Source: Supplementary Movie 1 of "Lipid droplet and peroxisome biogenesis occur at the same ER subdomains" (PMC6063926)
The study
The authors ask how sites of lipid droplet formation in the endoplasmic reticulum (ER) are determined, and whether they are related to sites of peroxisome formation. They work mainly in budding yeast with Pex30, an ER membrane protein with a reticulon homology domain (RHD), and look for a similar protein in animal cells. Their candidate is human MCTP2.

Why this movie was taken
To follow the C-terminal, RHD-containing part of MCTP2 in living mammalian cells. COS7 cells (monkey kidney line) were transiently co-transfected with YFP-MCTP2 (RHD) and the ER marker Sec61-mCherry. No other treatment is stated. Single panel, two-channel overlay; the colours are not stated, but red is presumably Sec61-mCherry and green YFP-MCTP2 (RHD), with yellow where both are bright. Widefield stacks of 20 images (0.3 µm steps) were deconvolved; a single plane is shown (printed Z=10). One frame every 60 s for 10 min, clock printed. Scale bar 10 µm.

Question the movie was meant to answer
Where is YFP-MCTP2 (RHD) relative to the ER, and does its distribution change over time?

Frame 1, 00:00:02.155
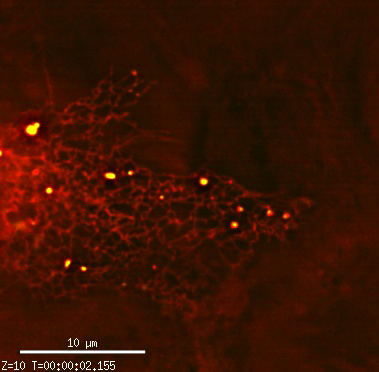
The ER of a COS7 cell is a continuous membrane system, and here Sec61-mCherry, a translocon subunit, outlines it: dense membrane toward the cell body opens into a polygonal web of tubules joined at three-way junctions, reaching into a tapering extension. In other work, reticulon homology domains insert as hairpins that bend the membrane and stabilise tubules, and yeast Pex30, which carries one, marks ER sites where lipid droplets and peroxisomes form. The experiment asks whether the RHD part of human MCTP2 also occupies discrete ER sites, and whether those sites persist.

At the start, YFP-MCTP2 (RHD) is concentrated in about a dozen bright puncta rather than spread visibly along every tubule. Most are small, roughly 0.4 to 0.5 µm across and so near the resolution limit; the elongated one is about 0.8 µm long and the largest, two-lobed one about 1.2 µm. They are scattered from the dense region to the tip of the extension, with a few much fainter ones at the upper margin, and many of the smaller ones lie on or against tubules. Both markers are bright in them, so the puncta probably contain or closely contact ER membrane, although saturation and bleed-through could exaggerate the overlap. A few dots carry mostly Sec61 signal. The puncta could be ER subdomains, but the largest may be clusters or overexpression aggregates. Lipid droplets and peroxisomes are unlabelled, so the puncta cannot yet be linked to either. The intact, open network suggests that the construct has not grossly disrupted the ER.

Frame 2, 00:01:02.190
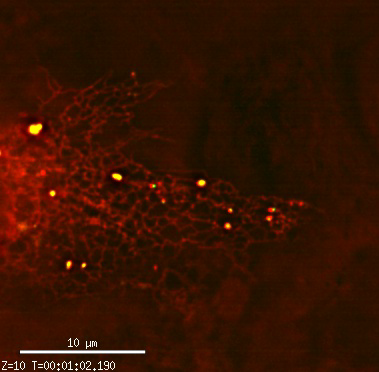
The ER web remodels within a minute, while most large YFP-MCTP2 (RHD) puncta persist. Many polygons between the cell body and the extension have changed outline, and branched tubules now stand out at the upper margin. In other cells, such turnover comes from tubules extending, sliding along microtubules and fusing into new junctions. The larger puncta keep their approximate size and shift by only about 0.2 to 0.5 µm, so they outlast the local tubule pattern and are not simply transient accumulations at particular junctions.

Smaller puncta seem more mobile. The one beside the elongated punctum is gone from its place, and one about 2 µm away may be the same object; those near the tip have also rearranged, but one-minute sampling leaves identities uncertain. Two of these small puncta now show YFP and Sec61 side by side, about 0.3 µm apart. If the channels were exposed in sequence, this probably reflects movement between exposures, though adjacent separate structures remain possible.

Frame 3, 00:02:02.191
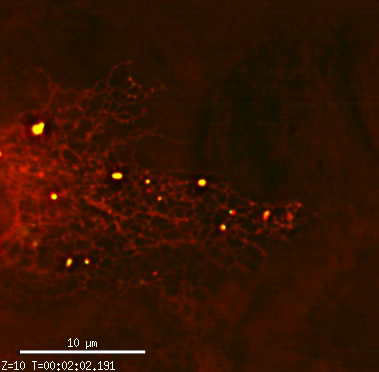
The ER keeps rebuilding its tubules while nearly all YFP-MCTP2 (RHD) puncta stay in place, strengthening the view that the larger ones are long-lived sites or bodies rather than products of a particular junction. At the upper margin the Sec61 branches now form a long curved tubule, and polygons in the extension are redrawn, though focus may account for some losses in this single plane. The three largest puncta shift by only about 0.2 µm or less; the elongated one also turns slightly, as might a body tethered within or against moving membrane.

Smaller puncta move about 0.2 to 0.6 µm. The one split between markers near the elongated punctum now shows them superimposed, while another farther out has become split in the opposite order. This favours motion between exposures over fixed neighbouring structures. Near the tip, two puncta are replaced by one elongated, Sec61-rich structure; they may have clustered or fused, but one-minute sampling cannot distinguish this from movement out of plane.

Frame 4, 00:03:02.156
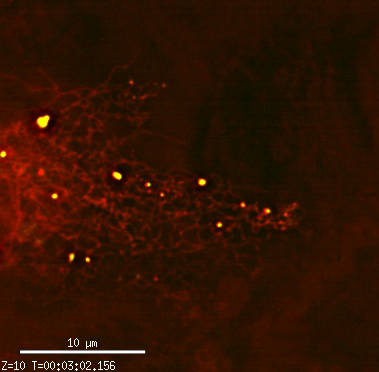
The largest YFP-MCTP2 (RHD) body can travel as a unit: it moves about 0.7 µm toward the upper margin with its two-lobed outline intact, so large puncta are not always nearly stationary. Its lobes stay joined, as expected of a cohesive cluster or aggregate, while nearby ER tubules are redrawn into straighter strands running toward that margin. Membrane or cytoskeletal movement probably carries it, but no motor or filament is labelled. The elongated punctum turns roughly 30° almost in place and the third large one barely moves, so the force is local rather than whole-cell drift.

Beyond the third, the split punctum is gone and another appears about 1.1 µm nearer the tip, possibly the same object. The one near the elongated body again shows separate Sec61 and YFP signals, consistent with intermittent motion between exposures. The elongated structure near the tip becomes rounder while its YFP signal stays about as bright, so the construct has not dispersed from it; its earlier length may have come from two bodies lying side by side.

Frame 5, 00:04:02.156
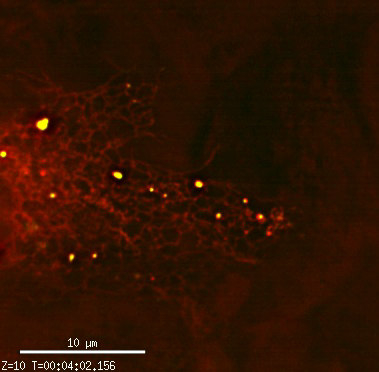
The ER is extending and re-closing its network while the YFP-MCTP2 (RHD) puncta persist as separate bodies. A curved Sec61 tubule now projects roughly 3 µm beyond the margin near the third large punctum, and the straighter strands at the upper margin have given way to closed polygons. Tubule extension and fusion probably account for both, though a tubule rising into this plane could look the same. No YFP punctum marks the new tubule's visible end.

The largest body slips back only about 0.2 µm, so its earlier move was a single step rather than sustained transport. Several smaller puncta shift 0.5 to 0.7 µm in different directions. The punctum near the tip moves about 0.7 µm toward the cell body as the adjacent ER tangle draws back similarly, suggesting mechanical coupling. Two Sec61-rich spots with little YFP appear nearby, so ER concentration alone does not predict where the construct gathers. The punctum near the elongated body again shows both markers superimposed.

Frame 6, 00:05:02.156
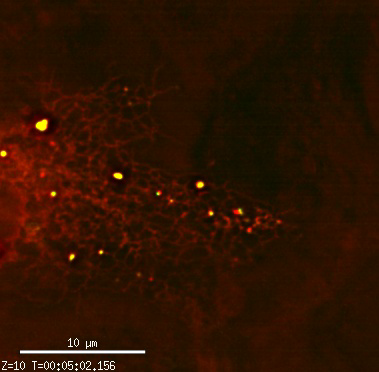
The ER near the tip draws back toward the cell body, and small YFP-MCTP2 (RHD) puncta move with it, as expected if they are attached to that membrane. The Sec61 tangle shifts by more than 1 µm and a Sec61-rich spot beside it about 1.5 µm, strengthening the case for mechanical coupling. The small punctum below the third large body also moves about 0.6 µm inward. Of two YFP puncta nearer the tip, one compound body remains; they may have clustered, or one may have left this plane.

The pull is local: the third large punctum barely moves, while two small puncta nearer the elongated body shift together about 0.65 µm the opposite way, probably on shared membrane or tracks. The compound body carries a separate Sec61 lobe on the side toward the cell body. Motion between exposures could produce that, but so could a Sec61-rich body lying against it.

The tubule beyond the margin is gone except for a faint spot, probably retracted or out of focus, while another now reaches outward at the upper margin, ending in a weak YFP signal.

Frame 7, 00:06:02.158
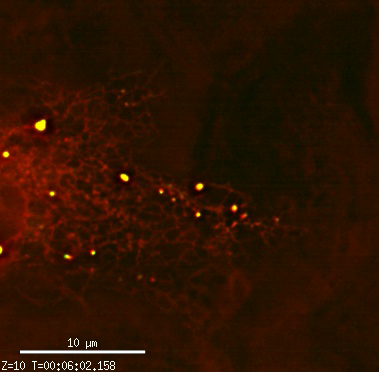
The YFP-MCTP2 (RHD) puncta keep moving as intact bodies through a remodelling ER. The small one between the third large punctum and the tip travels about 1 µm toward the cell body, and the compound body near the tip follows by about 0.5 µm, now compact with both markers superimposed. The loops of Sec61 tangle there have opened into sparser strands, yet faint tubules still reach the far end, so the pull-back is probably internal rearrangement rather than retreat of the whole extension.

The elongated body moves about 0.5 µm the other way, and the small pair beside it again shifts together, by about 0.25 µm, which supports shared membrane or tracks. Toward the lower margin, two small puncta step about 0.4 and 0.6 µm toward the cell body, so inward movement is not confined to the tip. One of them is split, with its Sec61 signal trailing its net travel. The order of the exposures cannot be read from this, since motion may reverse within a minute.

A bright body appears at the field's cell-body edge, probably having moved in rather than formed.

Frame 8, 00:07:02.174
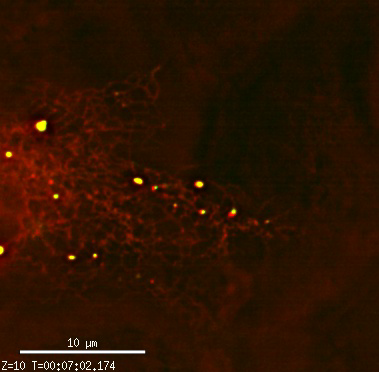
The elongated YFP-MCTP2 (RHD) body makes its longest step so far, about 1.1 µm toward the tip, without visibly shedding material, while the largest and third large bodies barely move. Such a local, directed jump probably reflects cytoskeletal transport or a pull from attached ER, since drift would shift all three. The faint outermost punctum near the tip goes the opposite way, about 0.8 µm toward the cell body, so opposed movements coexist in one extension.

The small pair beside the elongated body breaks step: one punctum moves about 0.5 µm toward the cell body, to within roughly 1.5 µm of the elongated body, while the other shifts sideways. The idea that they share membrane or tracks is therefore weakened, or holds only briefly. The one below the third body also reverses, moving about 0.45 µm outward. Near the tip, the separate Sec61-rich spot is gone and the compound body now carries a Sec61 lobe, suggesting contact without proving fusion.

ER strands at the upper margin have become loops with one outward-projecting tubule. Weak YFP signal runs along that tubule, with more YFP relative to Sec61 than in the central web, so the construct is not confined to puncta.

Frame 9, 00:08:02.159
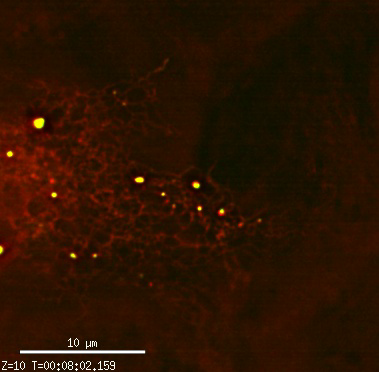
The ER near the tip draws inward again while it pushes tubules outward elsewhere, so extension and pull-back coexist within one cell region. The compound YFP-MCTP2 (RHD) body moves about 0.9 µm toward the cell body, and a faint punctum farther out moves about 0.65 µm the same way, as Sec61 strands there gather inward. This again fits puncta being carried with attached membrane. The compound body keeps a Sec61-rich edge, so its association with that material has lasted at least a minute.

At the upper margin, the projecting tubule has straightened and its end lies about 0.8 µm farther out; another projects beside the third large body. Neither ends in a bright punctum, but the upper one carries weak YFP along its length, with two to three times as much YFP relative to Sec61 as the central web. Bleed-through from Sec61 cannot explain that excess. A curvature preference of the RHD might: MCTPs are described as restricted to curved ER membrane (PMC13537348). The tubule beside the third body shows no such excess.

The small punctum that had approached the elongated body reverses, moving about 0.8 µm away, so the approach did not lead to lasting capture. The elongated body, after its long step, only turns and shifts by less than 0.2 µm, again showing brief movement rather than sustained transport.

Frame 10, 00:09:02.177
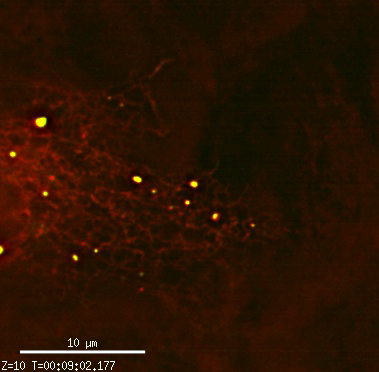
Most small YFP-MCTP2 (RHD) puncta in the outer extension move toward the cell body together this time. The one below the third large body travels about 1.1 µm, the one beside the elongated body about 0.8 µm, and the compound and outermost puncta about 0.65 µm each. A punctum in the dense region (0.7 µm) and a faint one at the upper margin (0.6 µm) go the same way. The elongated and third large bodies shift only about 0.2 µm inward, one other small punctum also only 0.2 µm, and those near the lower margin do not join in, so this is not whole-cell drift. Larger bodies may resist the pull through greater drag or tethering. Shared inward flow of ER or cytoskeleton is plausible, but neither motors nor tracks are labelled.

The Sec61 network still extends: a thin tubule now projects near the tip, and the tangle there has spread into loops. At the upper margin, a closed polygon has given way to a long strand, although focus could contribute, and the projecting tubule still carries weak YFP along it. The compound body's Sec61 lobe is no longer distinct, so that material has either merged with it or separated. Meanwhile the punctum beside the elongated body closes again to about 1.6 µm, so its approaches and withdrawals look like repeated excursions.

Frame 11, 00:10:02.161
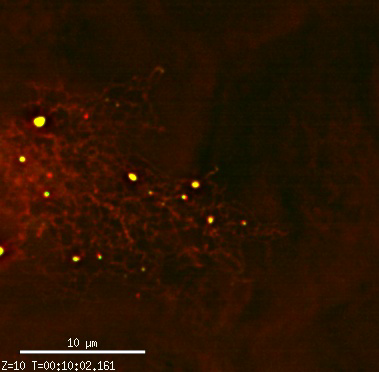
The inward drift of the outer YFP-MCTP2 (RHD) puncta continues for a second minute: the outermost moves about 0.7 µm toward the cell body and the compound body about 0.5 µm. The elongated body joins them by about 0.4 µm, so larger bodies are not always resistant. In the dense region, however, a punctum travels about 0.9 µm the opposite way, which argues against a cell-wide inward flow and favours local membrane or cytoskeletal pulls.

Tubules at the upper margin and beside the third large body draw back, the upper one by about 1 µm, and their ends curl. Weak YFP is now strongest at these curled ends, with two to three times as much YFP relative to Sec61 as the central web. This may reflect a preference of the RHD for strongly curved membrane, or construct gathering as the tubules shorten. Sec61 strands still reach past the outermost punctum. Sec61 trails YFP in two moving puncta but leads in the outermost, so exposure order remains unresolved.

Over ten minutes the main bodies have persisted without visibly dispersing into the remodelling ER, although some YFP does occupy tubules. Persistence fits stable ER-associated domains, but overexpression aggregates remain possible, and this movie cannot link them to lipid droplets or peroxisomes.

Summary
The ER of this COS7 cell is a continuous tubular network that keeps rebuilding. YFP-MCTP2 (RHD) gathers mainly in discrete bodies that travel within or against it. At 0 min, Sec61-mCherry outlines a polygonal web, and about a dozen bright puncta carry both markers. Polygons are redrawn every minute. Tubules project and withdraw, notably beside the third large body (4, 8 and 10 min) and at the upper margin (from 2 min on).

The three largest bodies persist. They move in brief steps: the largest by about 0.7 µm (2 to 3 min) and the elongated one by about 1.1 µm (6 to 7 min). The punctum below the third body works inward from the start; from 4 min the ER near the tip draws inward too, and small puncta there follow, most coherently from 8 to 10 min. A faint punctum at the upper margin also drifts about 2.4 µm inward from 3 to 10 min. Others move the opposite way, which favours local membrane or cytoskeletal forces over whole-cell drift. No filament or motor is labelled, so the mechanism remains a guess. Sec61 contrast in the web falls by about 40%, fastest in the first three minutes, probably mainly through bleaching, so late losses of faint tubules need caution.

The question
The movie answers this partly. YFP-MCTP2 (RHD) is concentrated in puncta along the ER. Weak YFP also lies on some tubules, clearest on the projecting one at the upper margin (7 to 10 min). Most puncta also carry Sec61 signal, so they probably contain or touch ER membrane. In the authors' companion movies, mCherry signal fades from such puncta while YFP remains, which argues against heavy bleed-through if the settings matched. Saturation and the single plane still prevent firm proof. The punctate pattern lasts ten minutes while the ER remodels, but positions change: compare 0, 5 and 10 min. Small puncta are more mobile than most large ones, and apparent losses or mergers near the tip are unresolved. Stable ER domains fit, as do overexpression aggregates. Nothing here links puncta to lipid droplets or peroxisomes.

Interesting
The upper-margin tubule holds two to four times as much YFP relative to Sec61 as the central web (7 to 10 min), and YFP is strongest where its end curls at 10 min. The tubule beside the third body gains a similar excess only at 10 min. The RHD may prefer strongly curved membrane; MCTPs are described as restricted to curved ER (PMC13537348). Uneven bleaching or focus could contribute. Confidence is moderate for the enrichment and low for the cause; test by comparing Sec61 and RHD mutants along growing and retracting tubules.

A few Sec61-rich spots with little YFP recur from 0 to 10 min, notably one in the dense region and one near the lower margin. They could be ER material in lysosomes, where mCherry keeps its fluorescence at low pH (PMC11864615). Confidence is low; test with LAMP1 labelling and bafilomycin.

The largest body shortens gradually, from about 1.2 µm and clearly two-lobed at 0 min to about 0.9 µm and nearly round by 8 min. Its lobes may coalesce, suggesting fluid material, or it may have rotated; its signal is saturated. Confidence is low; test with unsaturated volumetric imaging and photobleaching recovery.

The small outer puncta end about 3 to 5 µm nearer the cell body, if their identities are followed correctly, while the third large body shifts only about 0.7 µm. Small puncta may ride pulled ER, with larger ones tethered or slowed by drag. Confidence is moderate for the difference and low for the cause; test with faster imaging, labelled microtubules, nocodazole and dynein inhibition.

